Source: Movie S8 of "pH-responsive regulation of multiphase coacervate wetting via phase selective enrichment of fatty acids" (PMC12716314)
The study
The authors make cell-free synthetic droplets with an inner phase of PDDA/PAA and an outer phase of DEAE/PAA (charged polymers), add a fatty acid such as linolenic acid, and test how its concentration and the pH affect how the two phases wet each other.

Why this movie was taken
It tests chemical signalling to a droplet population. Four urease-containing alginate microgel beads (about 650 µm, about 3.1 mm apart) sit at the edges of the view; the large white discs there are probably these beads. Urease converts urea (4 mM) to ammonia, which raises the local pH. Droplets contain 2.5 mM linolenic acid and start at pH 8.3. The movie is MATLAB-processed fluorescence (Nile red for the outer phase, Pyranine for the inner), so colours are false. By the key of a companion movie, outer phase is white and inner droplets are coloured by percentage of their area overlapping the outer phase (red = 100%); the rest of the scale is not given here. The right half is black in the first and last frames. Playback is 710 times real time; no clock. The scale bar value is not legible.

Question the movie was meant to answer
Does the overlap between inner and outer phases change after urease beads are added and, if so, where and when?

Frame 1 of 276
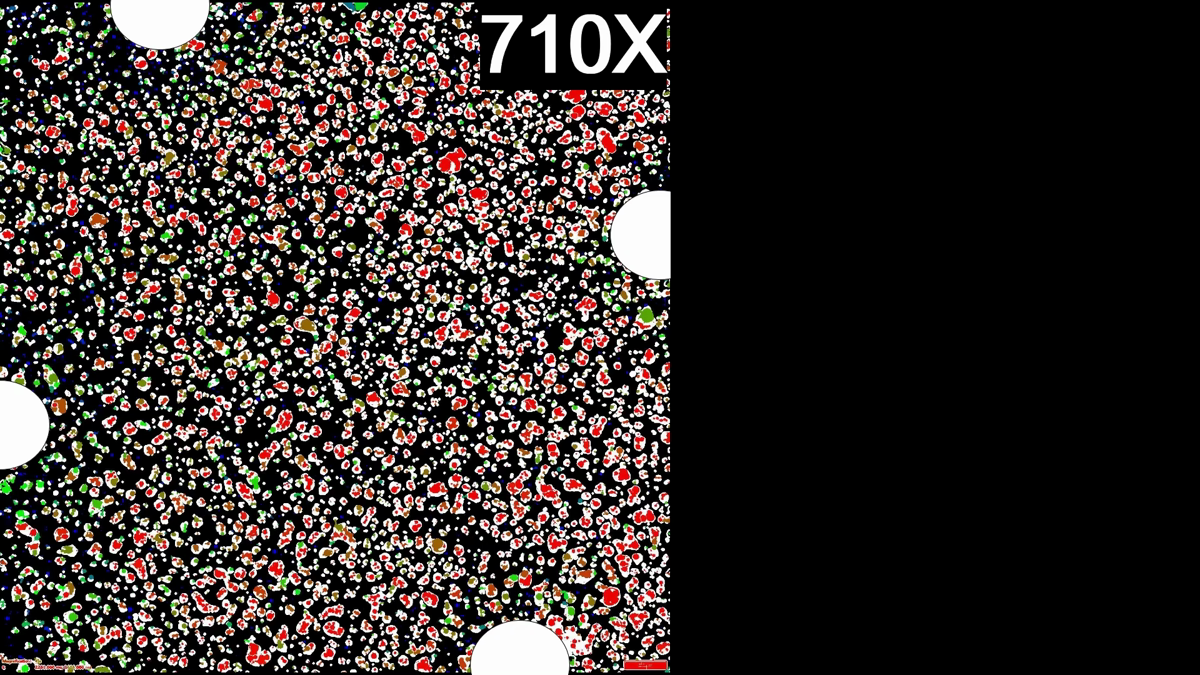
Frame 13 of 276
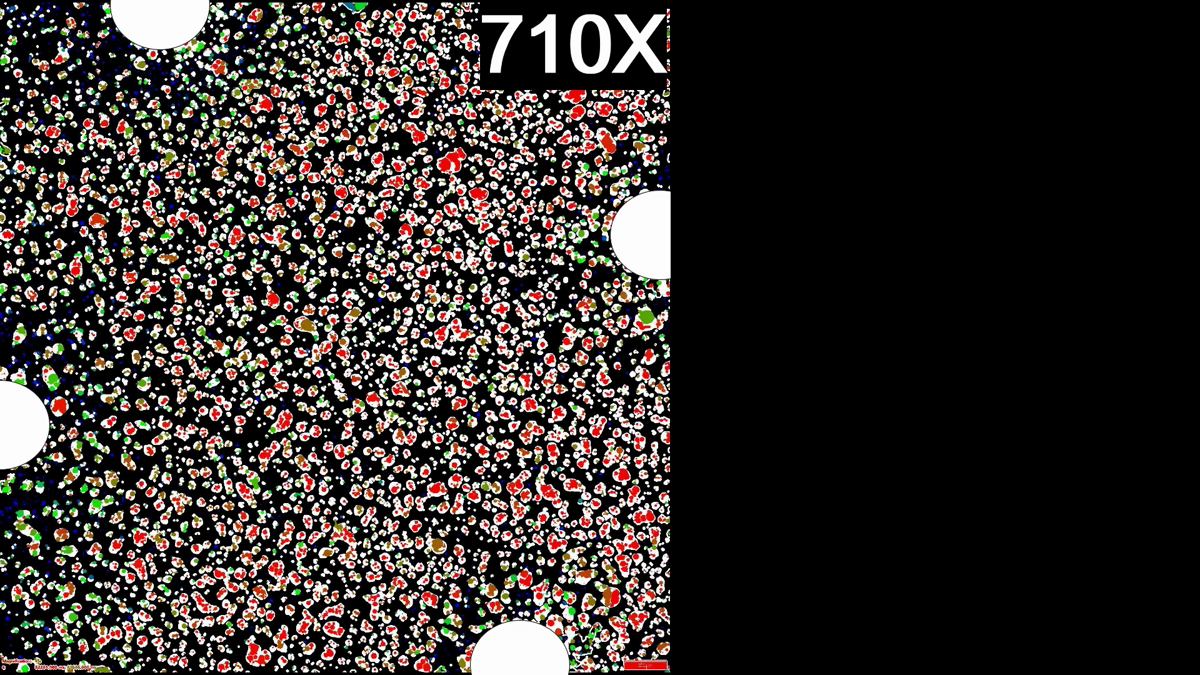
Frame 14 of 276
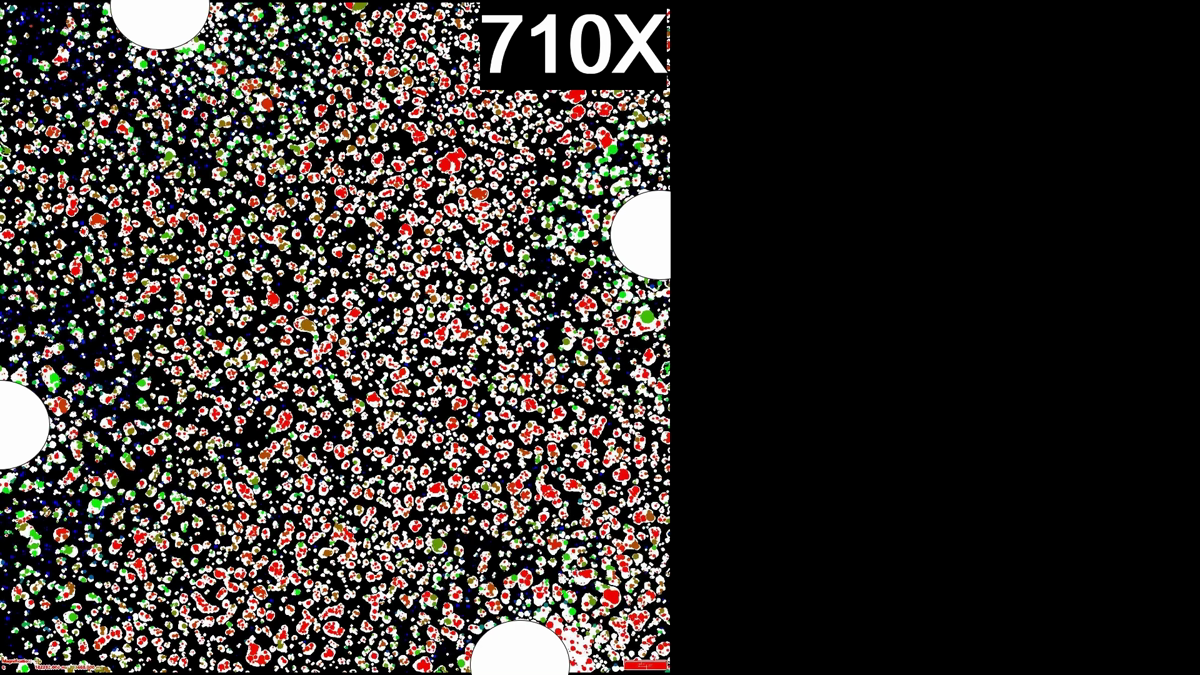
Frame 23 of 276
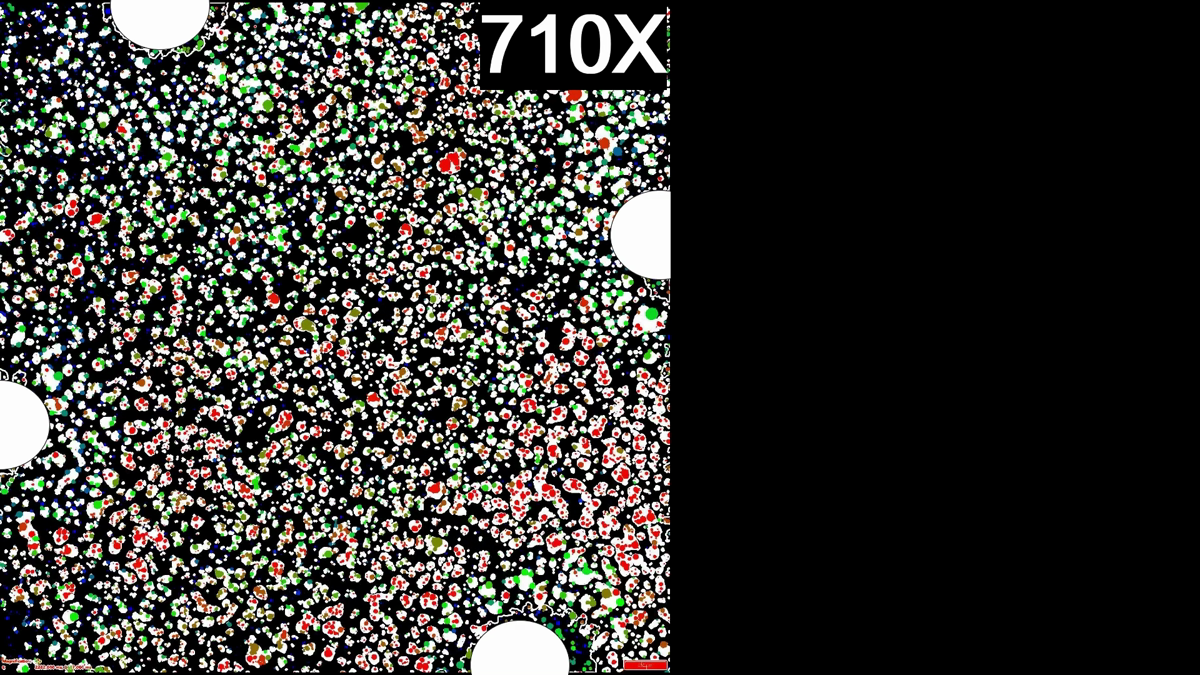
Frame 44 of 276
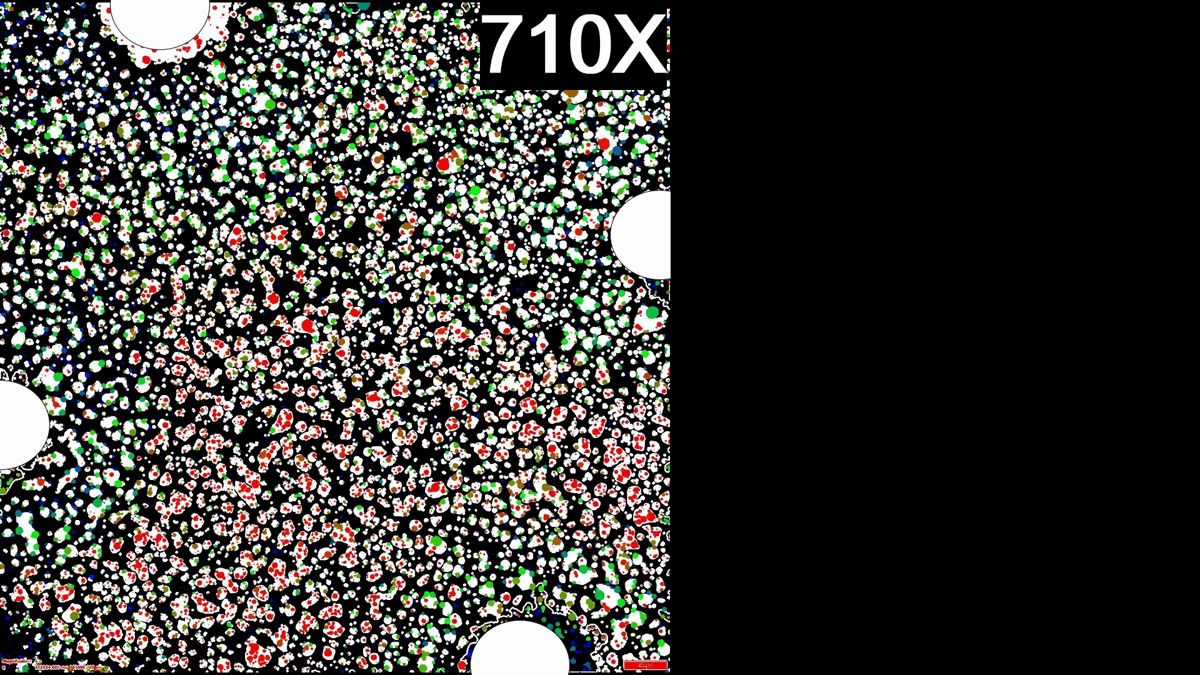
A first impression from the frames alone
Inner cores subdivide into many small round cores before any of them is expelled. Frames show: at frame 1 many interior cores are irregular and nearly fill their droplets under a thin rim of outer phase. By frames 23 to 47 the same areas hold droplets with several small, rounder, fully overlapped cores in a broader outer phase, and the cores reach the rim only later. Established: passive liquid cores normally reduce their number by fusing, so fragmentation needs a drive. Inference: rising pH may make linolenate act as a soap that lowers the tension between inner and outer phases, or water-rich vacuoles may cut the cores apart as the outer phase swells. Wetting theory with fixed phase volumes predicts a direct slide from engulfed to partly wetted and would not give this intermediate. The decisive step falls partly in the unrecorded gap before frame 23.

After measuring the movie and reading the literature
Splitting cores are probably pre-existing cores separating
In the colour-coded movie large inner cores seem to break into small round ones as pH rises, but raw images show that droplets already held several small cores which the processing had merged, so most of the apparent splitting is probably cores moving apart.

One test is missing: no raw images of the urease run cover the transition, so core number there cannot be counted. What follows is the best reading of the processed movie, one raw figure and one raw comparison movie.

The change the first reader saw is real in the processed movie. In 95 large core patches the mean number of pieces rises from 1.01 to 2.43 between frames 1 and 44, while droplet area grows 17%. Drift is absent and reverse selection gives a smaller effect, 1.24. First splits follow distance from the beads (rho 0.58), but 43 of 91 fall in a single update, so the act itself is hardly seen.

The starting "single" cores are often not single. Sixty per cent of 103 large patches are already lobed, and many are visibly touching cores. Fig. S26a sets raw and processed views of this experiment side by side at time zero: droplets with several green bodies carry one merged red patch. Fig. 4a draws the starting state with several cores and Fig. 4b shows them at 30 min. In Movie S5, where raw and processed views run together, 6 of 8 large patches cover two or more raw droplets, and the two largest cover ten each. The raw count there hardly rises, 123 to 127, then falls to 71. Movie S3 shows one core expelled whole.

I therefore favour pre-existing cores that spread apart and are then resolved, at about 78%. The merging at the start is shown. That swelling or vacuoles of the outer phase do the spreading is inferred.

Several results cut the other way. S5's processed patch count did not rise overall, 45 to 45, so S5 shows the merging but not the increase; S4 appears to share its field and was judged by eye. My lobe count stayed flat (69 to 63, 76 to 73) but misses small cores, and later rose to 89 in one area. Tightening the mask split only 3% of patches, so threshold alone is not enough, and 3 of 7 of the most compact patches came apart. Brightfield Movie S7 cannot separate cores from vacuoles.

The soap mechanism is not supported: the paper attributes dewetting to a rise in inner/outer tension, and its captions already warn that vacuolisation distorts early signals. True pinching in a minority remains possible, about 10%. What is new is only a caution: early core numbers in this processed movie should not be read literally.

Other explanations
Main-cause probabilities of the rest:
1. Soap-like fragmentation (lower inner/outer tension): about 3%. Against: no rise in raw S5 counts beyond +3%; the paper attributes pH-driven dewetting to an increase in gamma12 and gamma2. For: patch count rises in the mask; some compact patches split.
2. Vacuoles cut cores, or dark vacuoles and screening divide them only in the mask: about 10%. For: the paper puts vacuolisation before dewetting and calls the early overlap rise and green dip artefacts of it. Against: pieces lie in white outer phase and persist as round cores. Not tested directly.
3. Irregular cores round up and pinch as tension rises: about 6%. For: irregular outlines before the front and round bodies after in S7; splitting of some compact patches. Against: S7 cannot distinguish cores from vacuoles; no pinching recognised in raw S5.
4. Refocus or an acquisition gap at frames 19-23: about 3% as the sole cause, though a likely contributor to the abrupt step. Against: some splitting precedes it near beads and it follows bead distance.

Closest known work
Nearest opened: the source paper, PMC12716314. Same experiment; it shows multi-core wetted droplets, vacuolisation, then dewetting. Left as new: only the caution that core number in the processed movie is unreliable early on.
PMC12232295 (opened, selected passages): alpha-synuclein shifts nested UTP/pLL/R10 coacervates to partial wetting through interfacial tensions; released cores link or coalesce; multi-core droplets at 40 micromolar. Same: nested to partially wetted. Different: protein trigger; no core subdivision in the passages read.
PMC8179374 (not opened, abstract only): enzyme-driven pH changes regulate coacervate droplets; no core splitting in the abstract.

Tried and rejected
Drift. Selection bias alone: reverse control 1.24 vs 2.43. Mask tightening alone: 3% split, though a binary mask makes it a weak test. Lobe counting as proof of constant core number: rejected as too insensitive to small cores. S5 mask patch count as a replica of the S8 rise: it did not rise. S7 for core counts: bright bodies may be cores or vacuoles. S3: one core expelled whole, but a single droplet. Raw detectors can count large spheres more than once or miss faint cores, so raw counts are trends. Raw blobs lying in red fell 161 to 76 in S5, as expected of dewetting but also of the falling red signal.

